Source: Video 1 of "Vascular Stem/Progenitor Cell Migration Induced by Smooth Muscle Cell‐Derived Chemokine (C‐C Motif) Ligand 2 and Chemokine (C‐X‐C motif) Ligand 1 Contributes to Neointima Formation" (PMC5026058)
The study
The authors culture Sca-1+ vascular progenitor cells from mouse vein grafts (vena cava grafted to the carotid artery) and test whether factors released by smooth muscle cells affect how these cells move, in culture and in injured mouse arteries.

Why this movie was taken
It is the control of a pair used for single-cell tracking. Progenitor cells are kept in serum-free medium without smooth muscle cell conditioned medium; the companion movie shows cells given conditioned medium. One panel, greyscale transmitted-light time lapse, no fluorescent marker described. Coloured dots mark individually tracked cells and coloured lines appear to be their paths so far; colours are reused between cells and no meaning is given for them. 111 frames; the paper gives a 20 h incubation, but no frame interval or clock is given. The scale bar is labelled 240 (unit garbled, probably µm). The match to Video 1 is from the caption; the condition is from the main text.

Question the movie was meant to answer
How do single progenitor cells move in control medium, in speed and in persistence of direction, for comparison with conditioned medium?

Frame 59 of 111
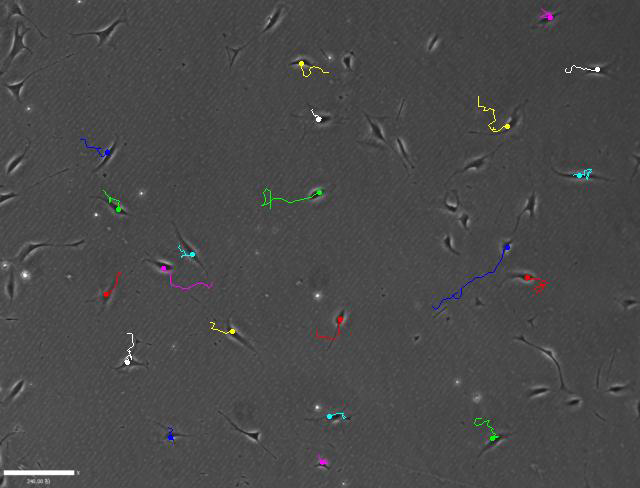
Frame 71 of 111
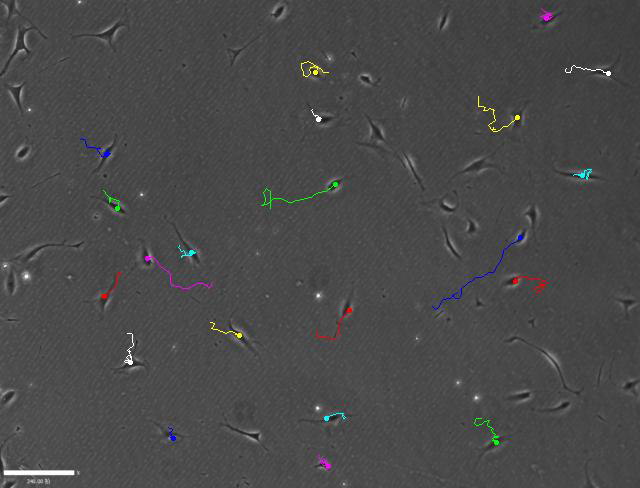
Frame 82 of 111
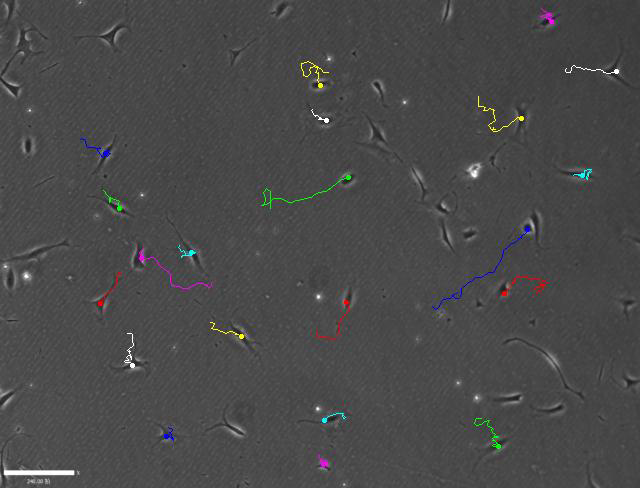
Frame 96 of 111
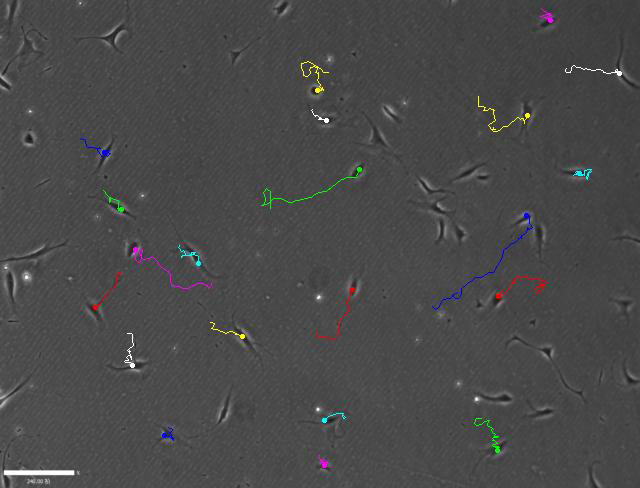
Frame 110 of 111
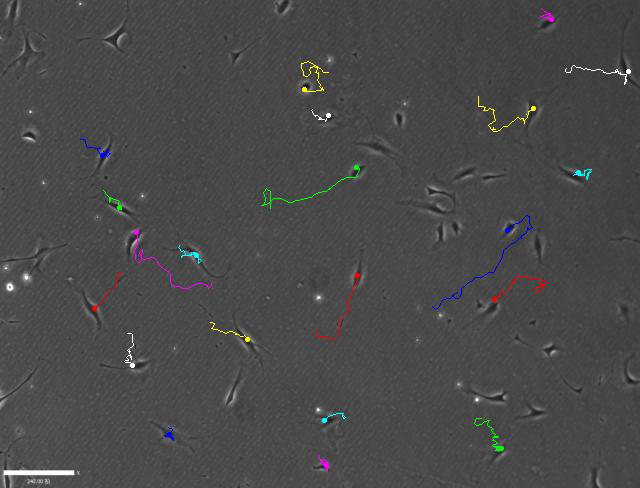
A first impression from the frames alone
A shed cell process shortens by itself over many frames and ends as a small refractile dot. Seen: the old process separates from the sliding sister at about frames 54-59. It lies alone as a thin strand, becomes progressively shorter (frames 59, 63, 67, 73), then turns into a compact bright dot by about frames 79-82. The dot is still there near the end. Nearby debris does not change like this. Known from other work: fragments without a nucleus can keep a working actomyosin cortex for some time. Inference: the tail may be a sealed, contractile piece of cytoplasm whose adhesions let go gradually from one end, rather than inert residue. If so, these cells shed living fragments while migrating, and the notes treat such fragments only as static leftovers. Slow degradation or passive elastic recoil are the alternatives.

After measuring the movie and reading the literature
Shed cell tails shorten; some become dots
Thin tails torn off crawling vascular progenitor cells often shorten with no cell touching them: six of eight followed got measurably shorter and three of eight ended as a small bright dot.

First, what is untested: no membrane, actin, DNA or viability marker, no inhibitor and no focus series exists for these movies, so whether the shed pieces are sealed, alive or contractile cannot be decided.

What is seen: crawling progenitor cells stretch long thin rear processes and some tear off. The strand named by the first reader does shorten with no cell body touching it. After drift correction, with flat focus and steady registration, it measures 22-24 px (about 75 µm if the bar is 240 µm) at frames 55-58, 18 px at 60-64 and 9-10 px at 71-72, and is a bright spot by 74-76 that stays to the end.

Its history needs correcting. The upper sister, not the sliding one, grew the process and lost it at frames 43-44; the lower sister overlapped it until 54-55. Shortening was stepwise, and at 66-69 the strand briefly lengthened from 11 to 18 px as its upper tip reappeared further along the lost parent's path.

I followed eight strands chosen by eye, five in the main movie and three in the conditioned-medium movie. Six of eight shortened in measured length and three of eight ended as a dot. Against this, one (o1) kept its length until it rounded, one (o4) mostly slid, two others only showed the trend once faint early frames were left out, and two earlier automatic measures failed or gave opposite trends. One compact remnant used as a control also shrank in one measure though not in another, so shrinkage is not special to strands. A black speck held its size, and an attached process held 35-39 px for 45 frames. One movie per medium cannot test whether the medium matters.

The best explanation is an adherent strand under tension, shortening as adhesions release. Pauses disfavour free recoil; compaction and brightening disfavour dissolution of the main strand. Slow peeling recoil, rounding of a dying strand, and a fibre too thin to see all remain open.

Figure 1, the only figure of this experiment, plots whole-cell tracks, speed and persistence; the text read and the supplied tables do not mention shed pieces. The nearest opened paper describes blebbisomes, large vesicles left behind on retraction; migrasomes and retractosomes are also related. What is left as new is the tail shortening itself, in this cell type. Ten keyword searches cannot establish absence, and older work on severed cell arms (from memory) makes it expected. I rate it real, recurrent and modestly interesting.

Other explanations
Passive elastic recoil: free recoil should finish within one frame (inferred); recoil limited by slow adhesion peeling is not excluded (0.25, overlaps the best explanation).
Rounding of a dying or depolymerising strand by membrane tension or swelling: fits the dots and the sudden rounding of TL2 and o1, and the slow shrinkage of compact remnants; not excluded (0.25).
Slow degradation: unlikely for the main strand, which compacts and brightens (0.05); possible for o3 and BR2, which fade.
Focus or drift artefact: excluded for the main strand by stable registration, flat focus and neighbours in focus (0.02); no focus series exists, so a purely local lift-off of part of a strand is not excluded.
Unseen fibre to a cell: a pull by the sliding sister is contradicted, since the strand moves away from it; a sub-resolution fibre toward the departed upper sister could explain the 67-69 shift (0.2 as contributor), and o4 lay near a cell throughout.
Particle landing on the site: excluded by kymograph continuity (0.02).

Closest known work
Nearest: PMC11906356 (blebbisomes, 2025; opened by keyword passages). Same - one large piece is released in a single retraction event and left behind as the cell moves, and stays active. Differs - round, blebbing, motile vesicles, not long adherent strands that shorten. Left as new: only the description of a detached tail shortening, in this cell type, and in 3 of 8 cases ending as a dot.
PMC12540046 (commentary; opened): same comparison.
PMC11473597 (migrasome/retractosome review; opened by passages): same - material left on or from broken retraction fibres; differs - vesicles of 0.5-3 µm or 50-250 nm; the passages read do not describe a whole detached process shortening.
PMC7842913 (BepC; opened by passages): same - failed rear detachment drags out tails and fragments cells; differs - bacterial effector, later fate of pieces not described in passages read.
PMC4552846 (abstract only): cut anucleate Dictyostelium and leukocyte fragments bleb; differs - made by microneedle.
From memory, not checked: classic work on autonomous movement of severed fibroblast arms and keratocyte fragments, which would make this expected.

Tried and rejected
Bright/dark width threshold gave a constant halo width after rounding. Ridge components failed on TL1 (rho +0.77 from broken pieces) and BR1 (nothing detected), gave TL2 rho -0.18, o1 +0.07 and o4 -0.43. Minimum-projection length broke strands into pieces and gave a wrong positive slope for TL2 (rho +0.66) and none for TL1 (0.01) or o4 (-0.05); rejected because the kymographs show the moving ends directly. In the matched-filter version only frames from 77 (TL2) and 81 (TL1) are used, a choice made after seeing the data. Strands were picked by eye, so ones that did not change could have been missed. Automatic search for new bright spots mostly found cell edges and track lines. One candidate (179,155, Video 2) belonged to an attached process; row (430,175) was only a cell; row (590,405, Video 2) was covered by a drawn track; (130,325, Video 2) began as an attached process that retracted and left a dot, and was not counted.

